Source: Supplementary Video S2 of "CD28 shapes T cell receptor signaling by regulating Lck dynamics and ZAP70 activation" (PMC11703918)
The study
The authors place live T cells (the Jurkat human line and mouse primary T cells) on antibody-coated coverslips and film fluorescently tagged signalling proteins at the contact surface. They compare stimulation of the T cell receptor (TCR) alone with TCR stimulation plus engagement of the co-stimulatory receptor CD28.

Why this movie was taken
It is the TCR-plus-CD28 condition; a companion movie shows anti-CD3 alone. Jurkat cells were transfected to express TCRζ-Emerald (green, a chain of the TCR) and ZAP70-Apple (red, a cytoplasmic tyrosine kinase); places with both signals look yellow to orange. The coverslip is coated with anti-CD3 and anti-CD28 antibodies. TIRF microscopy shows mainly fluorescence close to the coverslip. Single merged-colour panel, 120 frames, one every 3 s (about 6 min in all), at 21°C, a temperature chosen to slow the kinetics. No clock is printed. Scale bar 5 µm.

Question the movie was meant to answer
When and where do TCRζ and ZAP70 appear at the contact surface, and how do the two signals relate in time and space, when CD28 is engaged together with the TCR?

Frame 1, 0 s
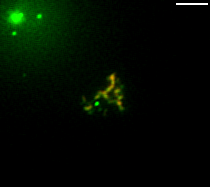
The Jurkat cell is in its first moments of contact with a coverslip that stands in for an antigen-presenting cell: anti-CD3 engages the TCR complex and anti-CD28 the co-stimulatory receptor. In T cells generally, engaged TCRs gather into microclusters, Lck phosphorylates the ITAMs of TCRζ and CD3, and ZAP70 moves from the cytosol to dock there through its tandem SH2 domains. ZAP70 signal at the membrane therefore suggests phosphorylated receptor, though it does not measure kinase activity. The experiment asks when and where the two gather with CD28 also engaged.

The cell touches only in part, along a branched network about 6 µm across with dark gaps, probably where folds or ruffles of membrane have landed first. TCRζ and ZAP70 already overlap along most of these strands, so receptor triggering has probably begun, though both would also brighten wherever membrane enters the TIRF field. Contact preceded this frame, so it cannot show which arrived first. One compact spot holds TCRζ without visible ZAP70, possibly a vesicle carrying unengaged receptor. The diffuse TCRζ-channel glow in the corner is probably a second cell or debris lying mostly above the TIRF field.

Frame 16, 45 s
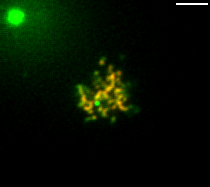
The Jurkat cell is spreading over the antibodies, and each newly attached patch of membrane seems to begin signalling in sequence, receptor first and kinase second. The contact widens from about 6 to 10 µm by adding separate patches at its edge, as expected if membrane protrusions land and anti-CD3 captures the TCRs they carry. An outlying patch shows faint TCRζ alone at 15 s, then gains ZAP70 over the next 10 to 30 s; the newest edge patches are still mostly TCRζ. This lag fits the time needed for ITAM phosphorylation and ZAP70 docking, although a dimmer Apple signal could also cross detection later.

The older strands hold their positions while ZAP70 brightens along them, so recruitment continues on receptors probably pinned by immobilised antibody, with no inward transport yet. The compact TCRζ spot stays put without visibly gaining ZAP70, consistent with a tethered vesicle or debris rather than triggered receptor. CD28's contribution cannot be separated here.

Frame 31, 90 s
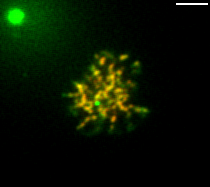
The Jurkat cell keeps spreading and now reaches outward with finger-like protrusions, each repeating the receptor-then-kinase sequence along its length. Several radial arms lengthen and the contact grows from about 10 to 13 µm, probably by actin polymerisation, though actin is not labelled. The arms appear as TCRζ alone, then gain ZAP70 from the base outward while their tips remain mostly TCRζ, as expected if the oldest attached membrane has had longest for ITAM phosphorylation. One outlying patch makes this change within about 10 to 20 s. A lower patch shifts from mostly TCRζ to ZAP70-rich; such a rise in ratio makes delayed detection of Apple a weaker explanation for the lag. Faint TCRζ arcs between arms suggest that sheet-like membrane is filling the gaps.

The central strands stay in place and their ZAP70 has already levelled off, changing little relative to TCRζ over this interval. Kinase docking there probably reaches a steady state within the first minute. Neither signal moves visibly inward.

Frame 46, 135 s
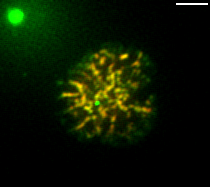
The Jurkat cell now spreads mainly as a sheet, with TCRζ leading at its margin and ZAP70 gathering behind. The contact widens from about 13 to 16 µm and rounds up as faint TCRζ membrane fills in between the arms, first along the lower edge and by about 114 s along the upper and right sides; one notch remains open. This is probably a lamellipodium driven by branched actin. Its dim rim has little visible ZAP70, so its receptors may be unengaged or only just captured.

Behind the rim, discrete clusters emerge and gain ZAP70. The tips of the left and right arms, mostly TCRζ at 90 s, turn ZAP70-rich within about 25 to 30 s, so the kinase catches up once a tip has settled.

Older central strands hold position and shift slightly toward TCRζ, mainly because their TCRζ signal rises by about 5% while ZAP70 stays nearly level. They therefore seem to capture or display more receptor without losing much kinase. The compact TCRζ spot still gains no visible ZAP70.

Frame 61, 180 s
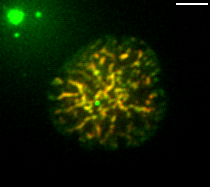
The Jurkat cell keeps spreading as a sheet, and receptor triggering now follows the margin outward as scattered small clusters. The contact widens from about 16 to 18.5 µm. TCRζ-dominated membrane advances on most sides and narrows the right-hand notch. Small puncta appear within the new upper and right membrane, as expected if anti-CD3 gathers receptors locally. A patch above the notch and another below it change from mostly TCRζ to ZAP70-rich within about 20 to 40 s. The upper of two outlying patches on the left, TCRζ alone at 135 s, gains ZAP70 from about 145 s and carries both proteins by 180 s, roughly 30 s behind its receptor; a newer patch below it is still mostly TCRζ.

The central strands stay fixed, with no visible inward flow. One site on an upper-left strand brightens in TCRζ from about 156 s and stays bright while its ZAP70 holds level, so its shift toward TCRζ reflects added receptor signal, perhaps from a vesicle nearing the membrane, rather than ZAP70 loss.

TCRζ spots beside the corner glow flash for single frames, two of them at 180 s, at much the same places as at 0 s. They are probably small structures on or near a second cell that bob in and out of the TIRF field, without visible ZAP70.

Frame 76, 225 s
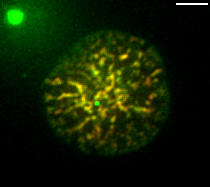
The Jurkat cell is still spreading, but more slowly: the contact grows from about 18.5 to 20 µm as a nearly round sheet, and advancing membrane fills the right-hand notch by about 216 to 225 s. Spreading may be nearing its limit as membrane tension rises, a guess this movie cannot test.

The receptor-then-kinase sequence continues at the edge. The upper left outlying patch becomes ZAP70-rich by about 195 to 204 s while extending a TCRζ-dominated tip, which itself gains ZAP70 by 225 s. The patch below it gains ZAP70 until the two proteins are nearly matched, and a short rod at the upper right turns ZAP70-rich, so delayed triggering still follows new attachment.

Behind them, the left arms reach their highest ZAP70 at about 195 s and then ease back by only a few percent while TCRζ creeps up, giving a slight tilt toward TCRζ. The kinase is therefore largely retained after its peak; slight release, declining phosphorylation or Apple bleaching could each explain the small drop. Clusters still show no inward transport.

The TCRζ spots near the corner glow keep blinking on and off at the same places, so they are not behaving as lasting contacts.

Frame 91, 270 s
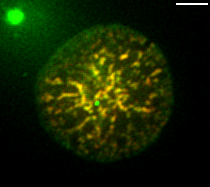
The Jurkat cell keeps adding sheet-like contact, and new receptor clusters still gain kinase just behind its margin. The contact grows from about 20 to 21.5 µm, much the same rate as in the last interval, so my suggestion that spreading was nearing its limit is weakened. TCRζ-dominated membrane advances furthest on the upper-left side, and a lower-left indentation fills by about 264 s. A narrow gap opens at the upper-right edge, perhaps where the membrane has lifted locally.

The lower of the two left outlying patches, with the two proteins nearly matched at 225 s, becomes ZAP70-rich by about 255 to 270 s without moving, and small ZAP70-containing puncta appear in the newer lower membrane. Most new clusters are now small and dispersed rather than arms, probably because a flat sheet delivers receptors evenly.

Older strands keep their shape, position and ZAP70 level, with no further tilt toward TCRζ. The kinase therefore remains with them, through long binding or exchange that this movie cannot distinguish.

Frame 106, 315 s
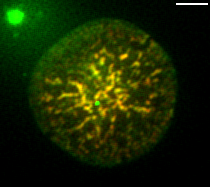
The Jurkat cell is still spreading, but the new membrane now produces few strong signalling clusters and instead gains ZAP70 diffusely. The contact grows from about 21.5 to 23 µm at a steady rate, furthest on the left and upper left. In both the upper-left and the lower sheet ZAP70 rises clearly during this interval as a fine mottling, without gathering into arms. The upper-left sheet looks dominated by TCRζ mainly because light from the neighbouring cell adds to that channel; its ZAP70 is at least as strong as in the lower sheet. Kinase recruitment therefore seems to continue under the flat membrane, but on receptors spread thinly, so neither protein reaches the level of the early strands.

The older strands keep their shape and position, and their ZAP70 does not dim, so bleaching of Apple is probably not why new membrane looks faint. There is still no centripetal transport after five minutes. Some left peripheral clusters that were ZAP70-rich tilt slightly toward TCRζ, which may reflect modest local release. The compact TCRζ spot remains without ZAP70 enrichment.

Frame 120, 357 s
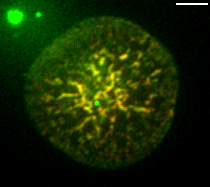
The Jurkat cell is still enlarging its contact, but from about 23 to only 24 µm, at little more than half the previous rate, and it can still start signalling at new sites. At the right margin, a cluster with a ZAP70-containing tail and a TCRζ-dominated outer end gains kinase along that end until both proteins match by about 340 to 357 s. Recruitment therefore continues late, even though most new membrane forms only faint mottling.

The central network remains recognisable and keeps both proteins after nearly six minutes, without inward transport. The ZAP70 signal dips by about a tenth in the last five frames, but by a similar amount in old strands, new clusters and sheet, so this is more likely an imaging fluctuation than kinase release. Immobilised antibody probably pins the receptors, and 21°C may slow movement. One site beside the upper-left strand gains a little TCRζ, possibly local receptor delivery. The neighbour's TCRζ spot reappears intermittently without visible ZAP70.

Overall, ZAP70 follows TCRζ to individual sites by about 20 s, mostly 10 to 30 s, and then largely remains with it. CD28's contribution needs the anti-CD3-alone comparison.

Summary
The Jurkat cell converts adhesion to the coated surface into local receptor signalling: immobilised antibody captures TCRs, and ZAP70 then accumulates at those sites, as expected if it docks on phosphorylated ITAMs. At 0 s a branched contact about 6 µm across already carries both proteins. By 90 s finger-like arms extend the contact to about 13 µm, with TCRζ at their tips and ZAP70 filling in from the base. From about 100 to 135 s a sheet, probably an actin-driven lamellipodium, fills between the arms. By 180 s the contact spans about 18.5 µm, with ZAP70-rich clusters behind a TCRζ-dominated margin. Spreading slows but continues, to about 21.5 µm at 270 s and 24 µm at 357 s, while the newest membrane gains both proteins mostly as faint mottling. The older network keeps its position and both proteins throughout, with no visible inward transport, probably because fixed antibody pins the receptors. Actin, phosphorylation and kinase activity are inferred, not labelled.

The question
At newly attached sites TCRζ appears first and ZAP70 joins about 20 s later, mostly 10 to 30 s, so recruitment spreads outward with the contact. Arm tips that are TCRζ-dominated at 90 s are ZAP70-rich by 135 s; on the left, the upper outlying patch follows by about 200 s and the one below it by about 255 to 270 s. Once joined, the two overlap through 357 s with ZAP70 largely retained. The compact TCRζ spot without visible ZAP70 at 0 s argues against Emerald bleed-through causing that overlap. The order at first contact is missed, because both are present at 0 s.

The companion cell on anti-CD3 alone shows the same order but a longer lag, about 35 to 40 s. Earlier work on anti-CD3 at 21°C reported about 27 s (PMC6336795). Faster recruitment with CD28 engaged is therefore suggested, but one cell per condition cannot establish it.

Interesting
First, the early contact leaves a lasting imprint: strands laid down in the first 90 s remain in place at 357 s. Their immobility is clear; pinning by antibody is likely, and slow transport at 21°C could add to it. Mobile ligands on a supported bilayer, and filming at 37°C, would separate these.

Second, late sheet-like membrane forms finer, fainter clusters than the early arms. It is dimmer in both proteins and still gains ZAP70, so sparse receptor is a better explanation than failed kinase recruitment. Receptors may become limiting, or flat spreading may distribute them more evenly. I am fairly confident of the pattern, less of the cause. Labelling actin and staining phosphorylated TCRζ at fixed times would help.

Third, clusters keep their kinase. On the oldest strands ZAP70 reaches a plateau within the first minute and stays near it, while TCRζ slowly rises; slight shifts toward TCRζ therefore mostly reflect added receptor. In the anti-CD3-alone cell, the oldest strands lose about a quarter of their ZAP70 between 90 and 357 s while TCRζ holds steady. CD28 might stabilise ZAP70 docking or sustain ITAM phosphorylation, but different bleaching or expression in two single cells could also explain it. More cells per condition, and photobleaching recovery of ZAP70, would test this.

